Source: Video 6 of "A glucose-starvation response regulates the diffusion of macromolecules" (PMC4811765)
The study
The authors withdraw glucose from yeast and ask whether this changes the physical properties of the cell interior. One test is to digest the cell wall with enzymes, giving spheroplasts, and look at cell shape. Fission yeast (Schizosaccharomyces pombe) is used because it is naturally rod-shaped.

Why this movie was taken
It belongs to a set of fission yeast movies: non-starved spheroplasts, starved spheroplasts, and this one, starved spheroplasts given glucose again. Wild-type cells were washed into minimal medium without dextrose for 1 h at room temperature, then treated with lysing enzymes and zymolyase in dextrose-free medium with 1.2 M sorbitol for 1 h at 30 °C. For glucose return, cells were spun down and resuspended in dextrose medium with 1.2 M sorbitol. Single panel, greyscale transmitted light, with no fluorescent marker. The meaning of the green boxes is not stated. 121 frames, 720 by 720 pixels; no clock or scale bar is visible in the frames supplied, and frame interval and time since glucose return are not stated.

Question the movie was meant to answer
What shape do starved, wall-digested fission yeast cells have after glucose is given back, and does it change over time?

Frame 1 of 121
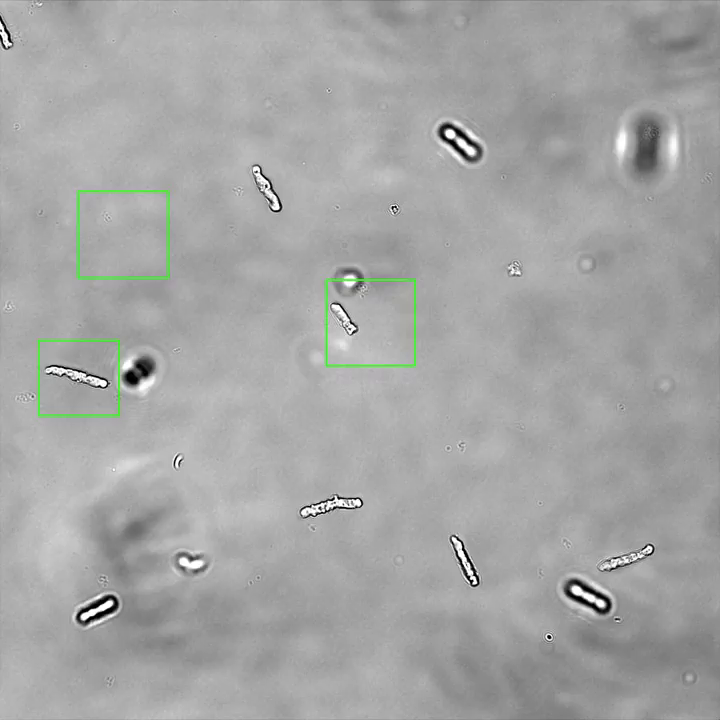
Fission yeast normally keep their rod shape because a stiff glucan wall contains turgor, while microtubules and actin direct new wall to the cell ends. Once the wall is gone, a fluid cytoplasm has little to resist membrane and cortical tension, so a spheroplast should round up, with sorbitol protecting it from bursting. A cell that stays rod-shaped without its wall must be held by something inside, such as a cytoplasm that has become solid-like. In other work, glucose-starved yeast lose ATP, their cytosol acidifies and large particles move less. This movie asks whether returning glucose, which should restart glycolysis and proton pumping, lets the cells relax into spheres.

At the start, the cells are still elongated although glucose is already back, for an unstated time. Several are narrow, with rough, buckled outlines and granular interiors, probably because 1.2 M sorbitol has drawn water out and little turgor or intact wall smooths the surface. A few are smooth, straight rods with thick, dark edges; they may retain more wall, though sitting at a different focal height would also thicken their edges. No wall marker is present, so remnants of wall could also be holding these shapes. None of the in-focus elongated cells has become a sphere.

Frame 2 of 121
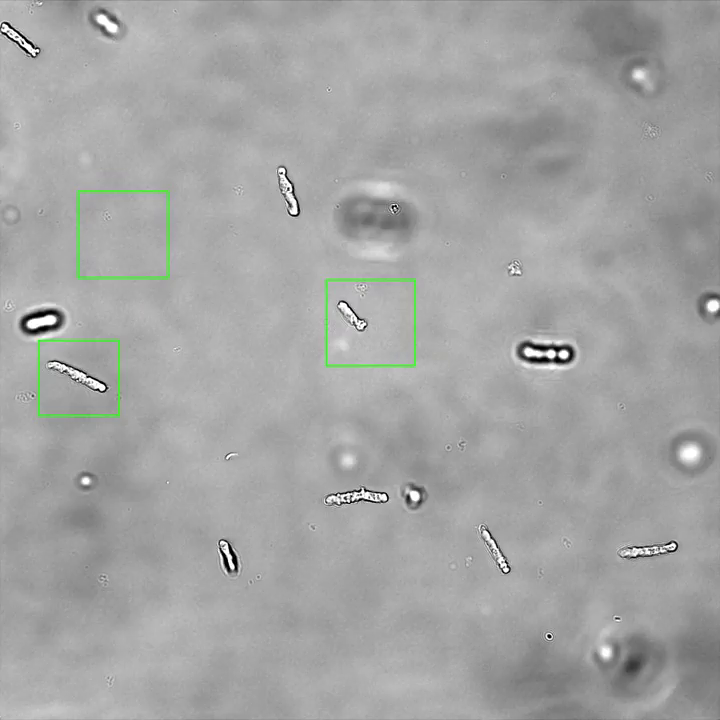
The cells are still locked in their elongated shapes and move like rigid bodies. The in-focus cells drift the same way by different amounts, and some turn, probably in residual flow after mounting. Yet the bent cell keeps its kink and the small bump beside it, and the short cell keeps its knobbed end. A liquid-like spheroplast should smooth such features under surface tension, so something is still resisting, either a cytoplasm not yet fluidised after glucose return or leftover wall. The unknown interval may simply be too short for relaxation, and this gentle drift loads the cells too weakly to test their stiffness.

My suggestion that smooth, thick-edged rods retain more wall now looks weaker: one tilted cell is thin-edged at one end and thick and dark-edged at the other, so focal height can produce that look. Floating cells have entered and left focus, so new round, blurred objects are not evidence of rounding.

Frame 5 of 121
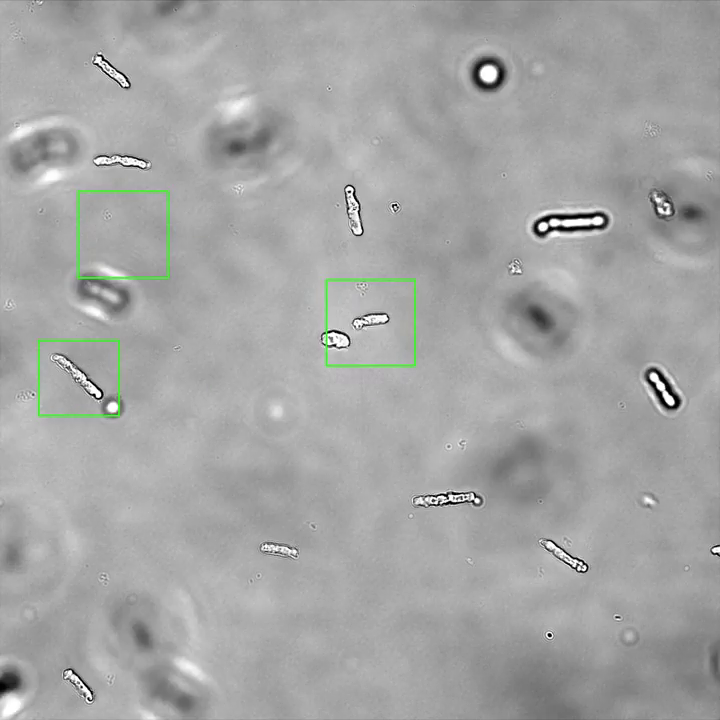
The starved cells keep their elongated form after glucose return, and the knobbed short cell now gives a small mechanical test. Its knobbed end stays put while its body swings through well over a right angle until the free end points downstream, like a weathervane. The knob is probably stuck to the glass. The body stays straight and about the same length, so it transmits this weak drag as a stiff rod, though a solid-like cytoplasm and leftover wall remain equally possible.

The bent cell looks straighter as it drifts, but it could be rolling so that the kink faces away; this is not clear relaxation. A small round body at one end could be a bleb or a passing particle.

The tilted, dark-edged cell now lies flat as a thin-edged granular rod, further support for focal height setting that look. A plump cell drifts in beside the knobbed one. It came into focus nearly twice as long as wide, with a shallow waist, and is already slightly shorter one frame later; that is too small a change to separate from tilt, but it makes this cell one to follow.

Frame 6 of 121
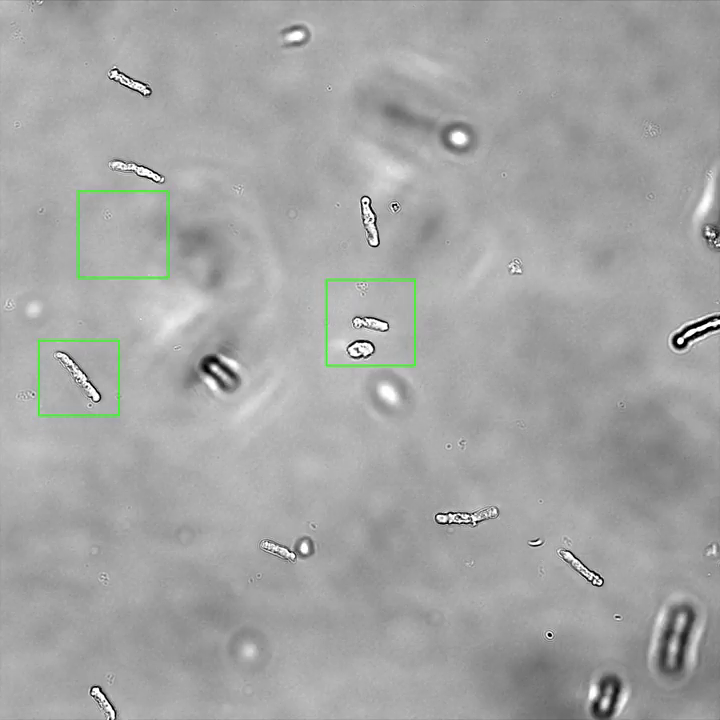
Most starved cells still hold their rod shapes, and the bent cell now gives the clearest sign of it. Its kink and small side bump are back after it looked straight in the last frame, so it had probably rolled and not relaxed. A fluid, wall-free cell that had straightened under surface tension would not be expected to regain the same bend. The bead at its end is gone, which fits a passing particle better than a bleb, although rolling could also hide it.

The knobbed cell swings a little further around its fixed end without shortening or thickening, and the long cell near the left edge stays almost in place and keeps its length. The plump cell drifting beside the knobbed one is different: it has shortened again and grown slightly wider, from nearly twice as long as wide to about one and a half times, though its outline is still lumpy. Tilt could shorten it but would not widen it, so it may be starting to round.

Whatever resists rounding therefore persists in most cells after glucose return, whether unfluidised cytoplasm or leftover wall. The thick-edged rods have been swept away or replaced, so they reveal nothing about shape recovery.

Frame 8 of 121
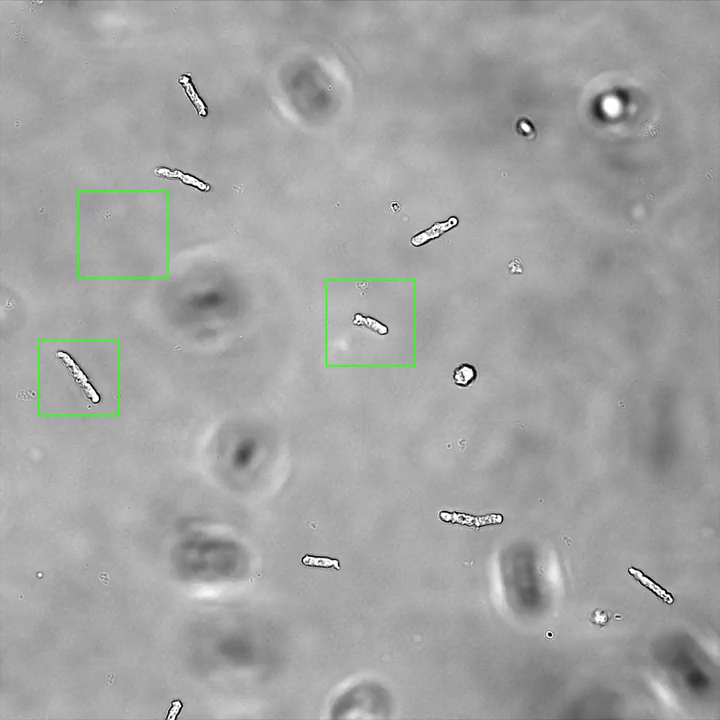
The rod-shaped starved cells still resist surface tension: they tumble and drift but none of the rods shortens or thickens. The cell above the knobbed one turns well over half of a right angle, keeping its length and its small rounded tip. A short rod lower in the field carries a tiny hook at one end throughout. Such a sharply curved feature should be among the first to smooth away in a fluid, wall-free cell, so either solid-like cytoplasm or leftover wall is still holding it.

The plump cell, in contrast, goes on rounding as it drifts. It is now only about a fifth longer than wide, with an angular outline, and it is wider than the oval it came from. An oval turned end-on would show only its old width, so turning alone does not explain this; tension is probably pulling this one cell together.

The bent cell straightens again to a shallow V, while its side bump stays at the bend. Rolling still explains this, but so would flexing at a weak hinge; my earlier reading of its returning kink as the clearest sign of rigidity was too strong.

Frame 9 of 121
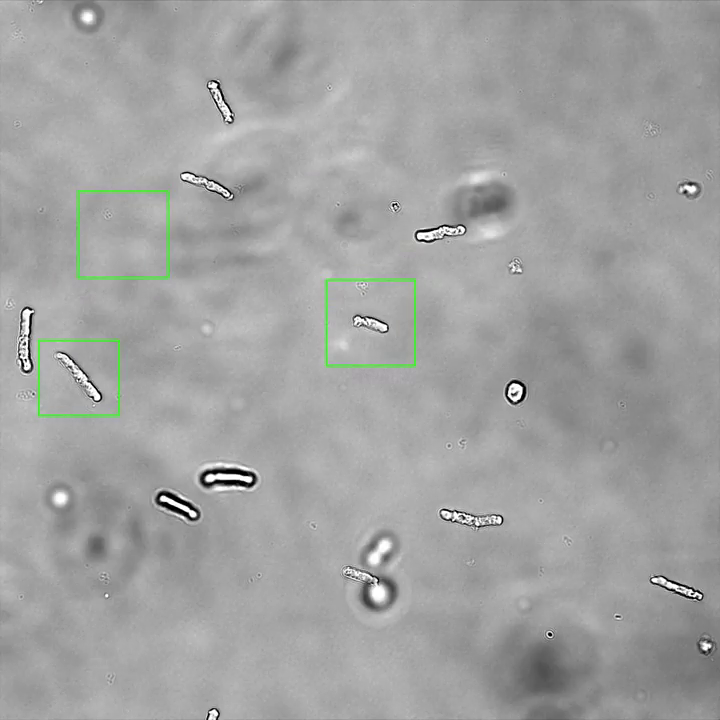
The starved rods still do not relax toward spheres: those that can be followed keep their length and width as the flow carries them. The bent cell has stopped drifting while its neighbours move on, so it has probably touched the glass. It holds the same shallow V and side bump, which gives no support to free flexing at a hinge, though one interval cannot exclude it. The long cell near the left edge and the knobbed cell also hold their shapes, and the rod above the knobbed one turns and shows a stepped, indented side without shortening. Solid-like cytoplasm or leftover wall could equally preserve such irregularities.

The plump cell hardly changes its proportions in this step, but its outline becomes smoother, with the angles of the last frame gone. It remains wider than it was as an oval, so it is rounding and not simply turning end-on. The newly arrived rods, including two with thick dark edges, have no earlier shape for comparison.

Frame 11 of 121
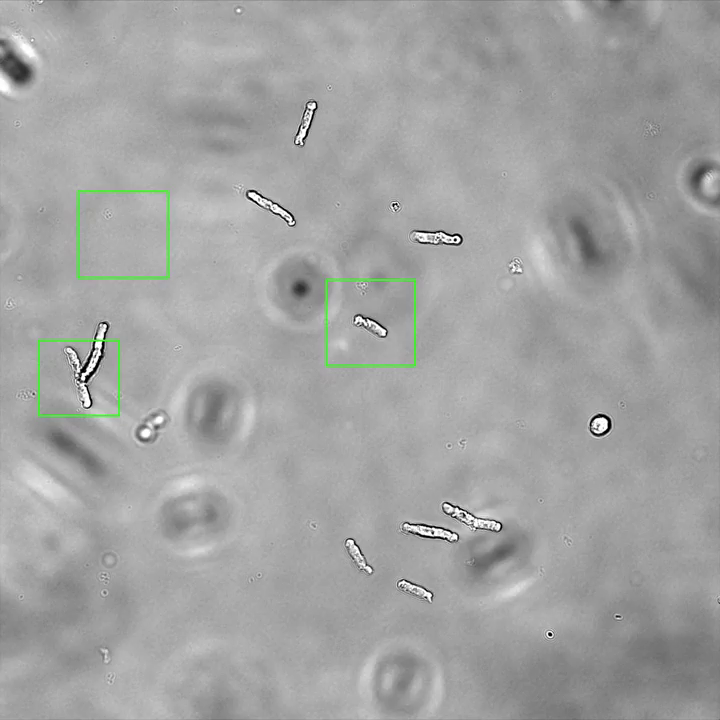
One starved cell has now become almost a sphere in view. The plump cell, which came into focus nearly twice as long as wide, is nearly circular: its length has fallen by about 30% since then while its width has grown by more than a tenth. Shortening with widening is what tension should produce in a cell of roughly constant volume, and end-on viewing, which I proposed earlier, cannot widen it. It began short, broad and waisted, so it was perhaps already partly rounded when first seen.

The rods keep their form even when one drifts into another. The cell carried in from the left edge now lies against the long, nearly stationary cell, forming a Y; both keep roughly their original lengths and show no obvious flattening at the contact. The incoming cell now looks curved after appearing straight, either because the contact and flow bend it or because it rolled to reveal an existing curve.

The bent cell turns slightly with much the same V, which favours a fixed shape over a floppy hinge. The two thick-edged rods probably slow and settle near the bent cell, where they appear thin-edged and granular, again pointing to focal height.

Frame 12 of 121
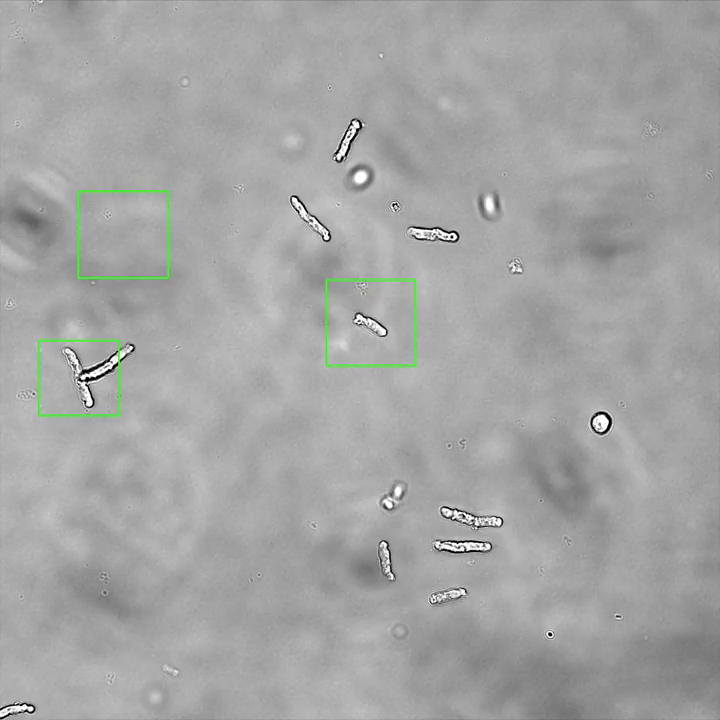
The starved cell that drifted into its neighbour now pivots about the contact like a rigid lever. One end stays put, probably stuck to the neighbour or the glass, while the free end swings roughly 40° downstream. The cell keeps its length and its gentle curve, which turns with it. Drag on a cell held at one end should bend the tip downstream, yet this curve bows the other way, so my earlier suggestion that flow bent the cell is now weak. The curve is more likely built in, preserved by solid-like cytoplasm or leftover wall. The neighbour barely moves, so it is probably well attached.

The other traceable rods turn or drift without rounding, and the knobbed cell is unchanged. The plump cell that rounded while drifting has almost stopped and stays circular, so its new shape is holding. One cell has therefore relaxed while its neighbours remain rods, which points to differences between cells in energy recovery or in how much wall is left.

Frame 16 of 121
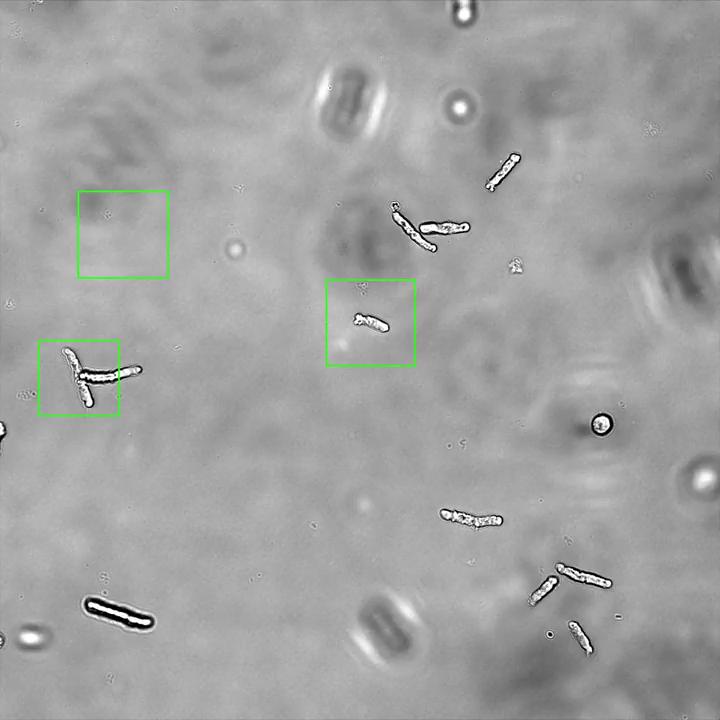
The starved rods still do not relax into spheres, even as they settle. The cell pivoting on its attached neighbour turns only about another 25° over four intervals, slowing as it lines up with the flow, and keeps its length and gentle curve. In the upper group, a long curved rod drifts in until its side meets the blunt end of a rod that has almost stopped; neither visibly dents. The short rods passing the stationary bent cell also turn without rounding, and the knobbed cell keeps its knob. Such shapes remain compatible with solid-like cytoplasm or leftover wall.

The circular cell stays in place and shows a granular interior inside a sharp round edge. It is roughly twice as wide as the rods, about what a rod would give if it rounded at constant volume. It is therefore probably a true spheroplast. It rounded in view, after glucose return, but it was already short and waisted when it came into focus, so relaxation may have begun earlier; its wall may also have been more fully digested.

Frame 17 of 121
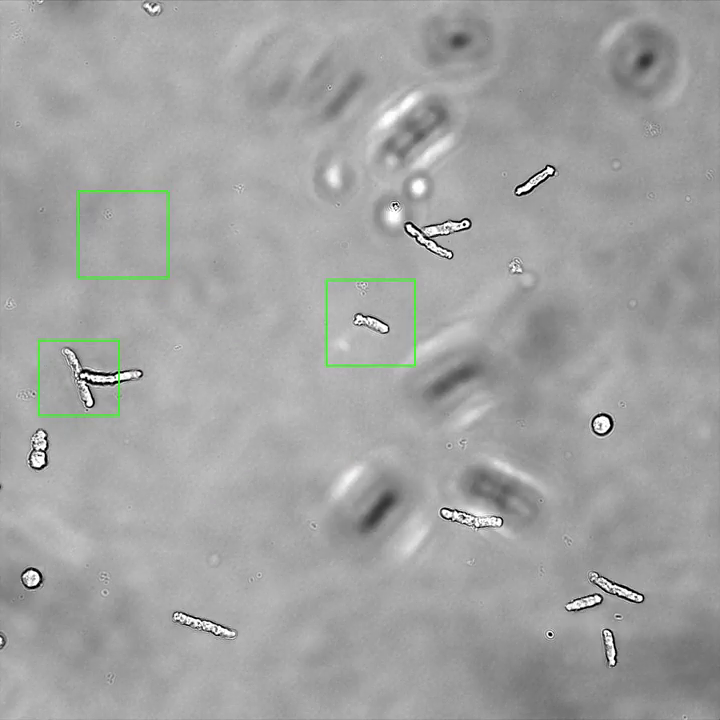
The preparation now looks mixed: most starved cells remain rods, but some bodies are clearly rounded. A second nearly circular cell and a two-lobed one, broader than the rods, arrive at the left side. The lobed one could be two adhering spheroplasts, or one cell rounding on either side of a septum or residual wall band. Both were already rounded on arrival, so they do not show that returned glucose caused it; uneven wall digestion would also produce such a mixture.

The followed rods still behave as stiff bodies. In the upper pair, the drifting curved rod slides along its neighbour, whose touching end shifts while its far end stays nearly fixed, a turn of roughly 10° with no visible dent. The thick-edged rod lower in the field becomes thin-edged and granular as it drifts, as expected from settling into focus. The attached, knobbed and bent cells, and the earlier circular cell, keep their shapes.

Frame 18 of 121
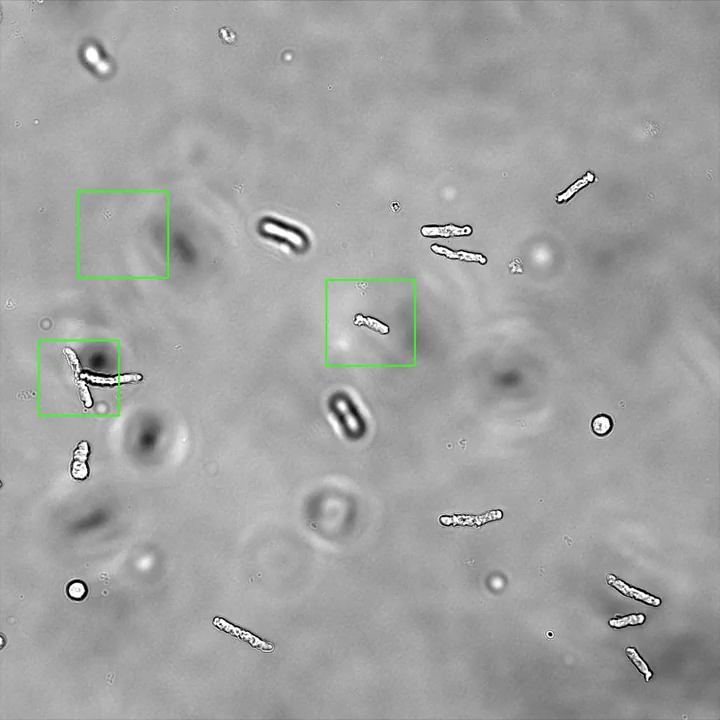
The starved rods behave as separate stiff bodies, not as fluid drops that merge or dent on contact. The upper pair has come apart: the drifting curved rod slid off its neighbour and now lies beside it, and neither has a flattened or dented side. Their contact was therefore weak and left no lasting deformation, as either solid-like cytoplasm or leftover wall would allow. The bent cell swings about 15° but keeps its length, shallow V and side bump, and a short rod shows a tiny pointed tip as it turns. The knobbed and attached cells barely change.

The two-lobed body turns as it drifts, and its deep waist becomes shallower, with a tapered upper part above a rounder lower one. Two adhering spheres should show a cleft from any side, so that reading is weaker; one irregular, partly rounded cell fits better, although true relaxation cannot be separated from rolling in one interval. Both circular cells stay circular. No followed rod rounds up.

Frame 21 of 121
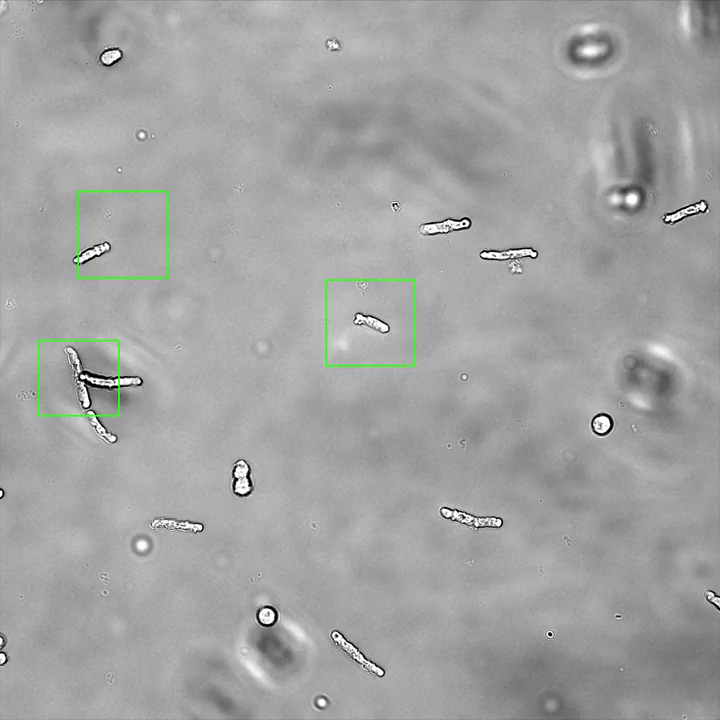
The starved rods still keep elongated and irregular shapes, but the two-lobed body may be slowly compacting. Its waist, which had faded, returns as a deep notch on both sides, after appearing lopsided and then tapered as the body tumbled. That fading was therefore probably rolling, yet the body is also about a tenth shorter than when it arrived. Tilt could shorten it and it has not clearly widened, so relaxation is only possible here. I discounted two adhering cells too readily: a cleft can be masked when one lobe partly covers the other, and a septated cell or residual wall band also remains possible.

The bent cell rotates by roughly 15° with the same V and side bump, again more like a fixed shape than a hinge. A newly arrived curved rod stops beside the attached pair without obvious bending, and a thick-edged rod with a hooked end becomes thin-edged at almost unchanged length. Both circular cells stay circular, while a newly arrived oval cell was already broad. No narrow rod has become a sphere since glucose returned; solid-like cytoplasm and leftover wall remain unresolved.

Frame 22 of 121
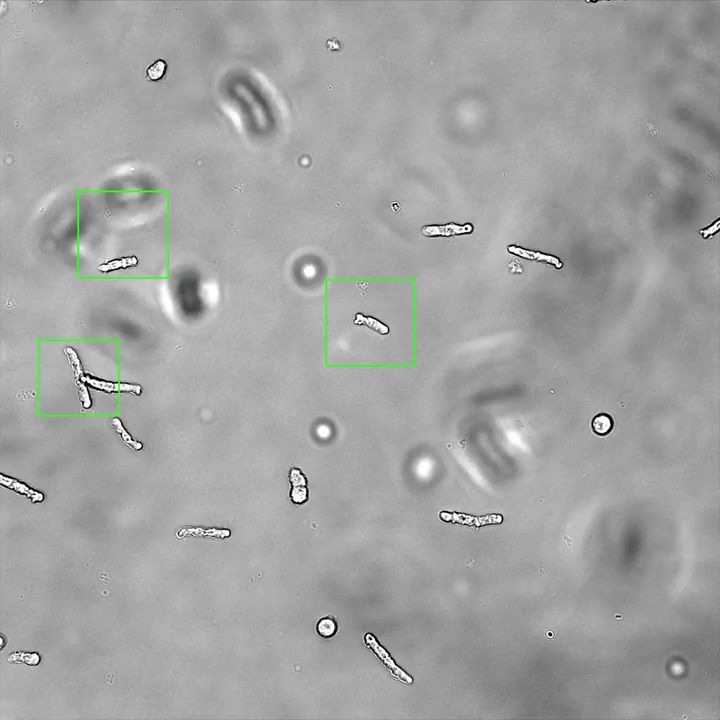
The starved cells still resist surface tension after glucose return, and the new motion is turning and drift, not relaxation. The rod with the tiny rounded tip turns about 20° beside its slower neighbour, keeping its length and that tip. The attached lever cell swings a few degrees more downstream at the same length; its edges thin as it turns, more likely from settling into focus than from any change in its wall.

The two-lobed body now looks slimmer, with a one-sided notch, and the oval cell that had arrived broad has turned to show a tapered end, the opposite of smoothing. Rolling explains both. The drifting circular cell stays circular in any orientation, as a true sphere should.

I wrote that the curved rod had stopped beside the attached pair; it has now moved on, still curved, so any contact was brief. Solid-like cytoplasm and leftover wall remain equally possible.

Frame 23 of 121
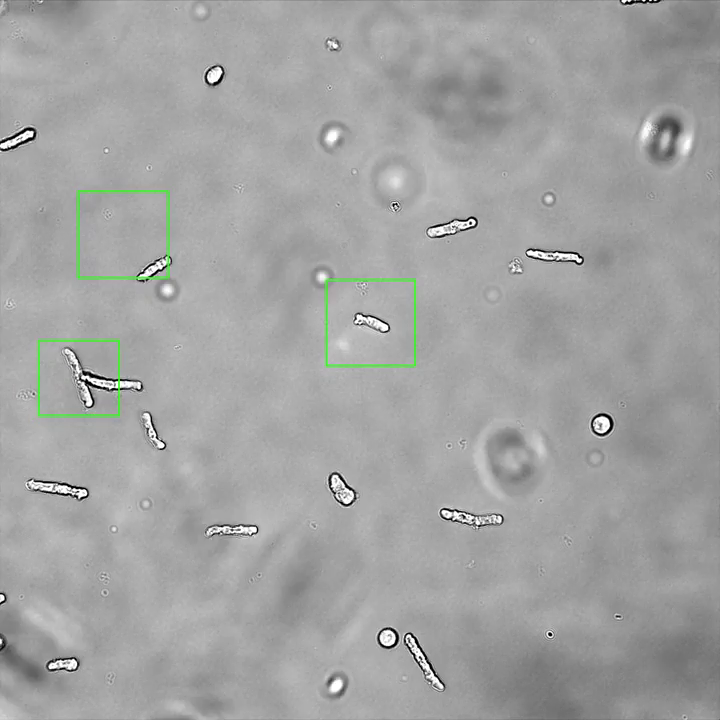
The starved rods still turn in the flow without relaxing. The two rods of the upper pair each rotate roughly 10°, yet one keeps its stepped side and the other its tiny rounded tip. The curved rod that left the attached pair also turns at nearly the same length. The attached Y may turn slightly as a unit, with the lever and its neighbour rotating a few degrees in the same sense, which would fit adhesion between them; the shift is small.

The two-lobed body again looks pear-shaped with a shallower waist. It has regained its notch before, but it is now about 15% shorter than on arrival, so slow compaction is becoming more likely than rolling alone. The oval cell that had shown a tapered end is now a smooth, thick-edged oval, though a higher focal position could hide its irregularities. The drifting circular cell outpaces the nearby rod and stays circular beside it. Solid-like cytoplasm and leftover wall remain unseparated, with no narrow rod rounding up.

